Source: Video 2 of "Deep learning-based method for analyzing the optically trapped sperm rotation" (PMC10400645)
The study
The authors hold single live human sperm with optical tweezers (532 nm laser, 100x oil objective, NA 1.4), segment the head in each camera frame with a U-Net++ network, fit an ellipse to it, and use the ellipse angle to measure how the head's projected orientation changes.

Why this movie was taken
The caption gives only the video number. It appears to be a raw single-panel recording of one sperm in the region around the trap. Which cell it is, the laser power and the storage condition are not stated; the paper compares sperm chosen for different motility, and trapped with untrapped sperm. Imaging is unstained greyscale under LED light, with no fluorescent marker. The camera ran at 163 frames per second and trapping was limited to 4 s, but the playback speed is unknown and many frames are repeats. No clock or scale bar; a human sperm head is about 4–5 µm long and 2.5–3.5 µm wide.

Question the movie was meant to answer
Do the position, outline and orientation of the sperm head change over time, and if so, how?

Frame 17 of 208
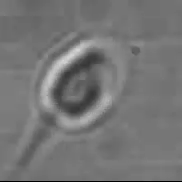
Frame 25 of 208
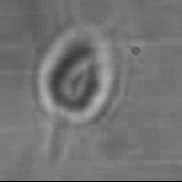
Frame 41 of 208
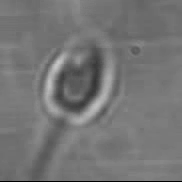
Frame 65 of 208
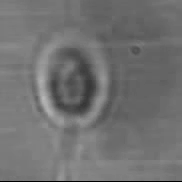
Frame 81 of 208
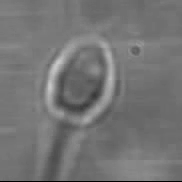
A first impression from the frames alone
Midpiece swings in the image plane and out of it with a fixed lag, suggesting an elliptical, handed beat. Seen: the midpiece is usually a dark line. Its core turns pale or it nearly vanishes at frames 25, 57-65, 105, 145 and 185, about one image after its outermost sideways angle (17, 49-57, 97, 137, 177). When the sideways extreme came early (49-57), the pale phase began early too. Established: a thin phase object can change between dark and bright contrast across focus. Inference: pale core marks an excursion in depth, always in the same order after the sideways extreme. One image of a five-image cycle is roughly a quarter cycle, so the midpiece would trace an ellipse with consistent handedness and not a flat arc. This could supply torque that rolls the head. The notes record paling per cycle but not this lag as evidence of beat geometry. Skipped images could reverse the apparent order, so handedness is not readable.

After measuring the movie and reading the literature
Trapped sperm's tail fades after each sideways swing
In one laser-held human sperm, the front of the tail faded from view just after its widest sideways swing in all five swings seen, which suggests motion in depth as well as sideways, but depth was not measured and the movie skips too much time to show the direction of any loop.

Three tests that the proposed loop needs could not be run: a focal stack to turn fading into depth, a full-rate recording to fix the order of events, and a second cell. What follows concerns one cell and five swings.

The first reader's main sighting holds. Of 26 distinct images, 20 show a clearly dark midpiece and six a weak or absent one. All five sideways swings are followed by fading. Hand-measured angle predicts contrast one image later (r=0.80) but not in the same image (0.11), and surrogates rarely match it (p=0.004). The lag is less fixed than claimed: it is exactly one image in five of five swings with hand angles but three of five with fitted ones, and image 7 is already pale at the extreme. The core mostly disappears; it becomes brighter than its flanks in only one of six images.

Depth is the likely cause but is inferred. In the wide-field movie of the same cell, four of five extreme images show a tail dark near the neck, and four of five following images show pale or split fringes starting close to it. Fixed debris stays in focus. A related study used such contrast to place the tail of trapped human sperm above or below focus. At similar angles, contrast differs between outgoing and returning images, which suggests an open path. Against this, one pale image by hand angle, and two by fitted angle, lie at the opposite extreme, as a flat oblique beat would give.

Two further claims are not supported. The head also changes in pale images, looking longer and darker, so the whole cell may be pitching or rolling; nothing isolates an elliptical flagellar beat or a torque. And image order is not time order. Neighbouring sperm move too far between images for consecutive camera frames, and Fig. 2c implies tens of milliseconds. Fig. 3c shows about 12 head swings per second. At 67 ms per image the order would be reversed, at 99 ms preserved. Handedness cannot be read, as the reader suspected.

The paper's text, four figures and supplements never treat the midpiece or depth. Yet three-dimensional beating, and rolling in optical traps, are established for human sperm. The observation is real but ordinary. Its use is as a caution that the paper's ellipse angle may be a projection of three-dimensional movement.

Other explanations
1. Flat beat in a tilted plane: about 15%. For: one of five pale events (image 3) is at the opposite angular extreme by hand angle, two of five (3, 13) by fitted angle, and a flat oblique path predicts this. Against: the other events, and zero-lag r only 0.11–0.20.
2. Stage, focus, compression or passing-cell artefact: about 4%. For: background is disturbed in images 7–8. Against: debris constant, and four of five events lie outside those images.
3. Chance alignment: about 3%. Surrogate p=0.004, with unblinded angles.
4. Other optical causes, such as midpiece orientation changing contrast without depth: about 3%. Not tested.
These and the best explanation sum to 100%. Within the best explanation, two questions stay open. Driver: whole-cell pitching or rolling about as likely as the flagellum's own 3D beat; the head changes favour a whole-cell part, but head width gives no significant roll rhythm (p=0.17). Timing: an aliased fast beat is somewhat more likely than a true slow cycle; Fig. 3c supports the first, reported 4–8 Hz rolling of trapped sperm the second.

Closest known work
Nearest opened: PMC9790903 (passages read): optically trapped human sperm, tail above or below focus read from bright or dark axial contrast, right-handed longitudinal rolling in vertically trapped cells; cites 4–8 Hz rolling of trapped sperm. Same: cell type, trap, contrast cue. Differs: chirality there is for vertically trapped cells; I saw no midpiece-angle against contrast lag in the passages read.
PMC10729817 (passages read): free human sperm, helical 3D beat, conserved head rotation; bright and dark head regions from inclination. Differs: untrapped.
Not opened, abstracts only: PMC8249298 (non-planar beat by holography), PMC6023239 (depth excursions nearly as large as the in-plane envelope), PMC3926395 (rotational dynamics of trapped human sperm).
Left as new: only a five-cycle description, in one horizontally held cell, of fading after the sideways extreme; no new mechanism.

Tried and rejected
Head-width oscillation as a roll readout: peaks at 0.19–0.21 and 0.42 cycles per image, not significant (p=0.17). Horizontal halo width as a defocus index: thresholds caught background. Core minus far background: rejected because passing cells alter background, notably in images 7–8. Matching the movie's angles to Fig. 3c: by eye only; the movie's 46° and 178° do not appear there. Automatic free-sperm tracks: possible identity swaps, so only a rough bound. Surrogate tests were not repeated with fitted angles.

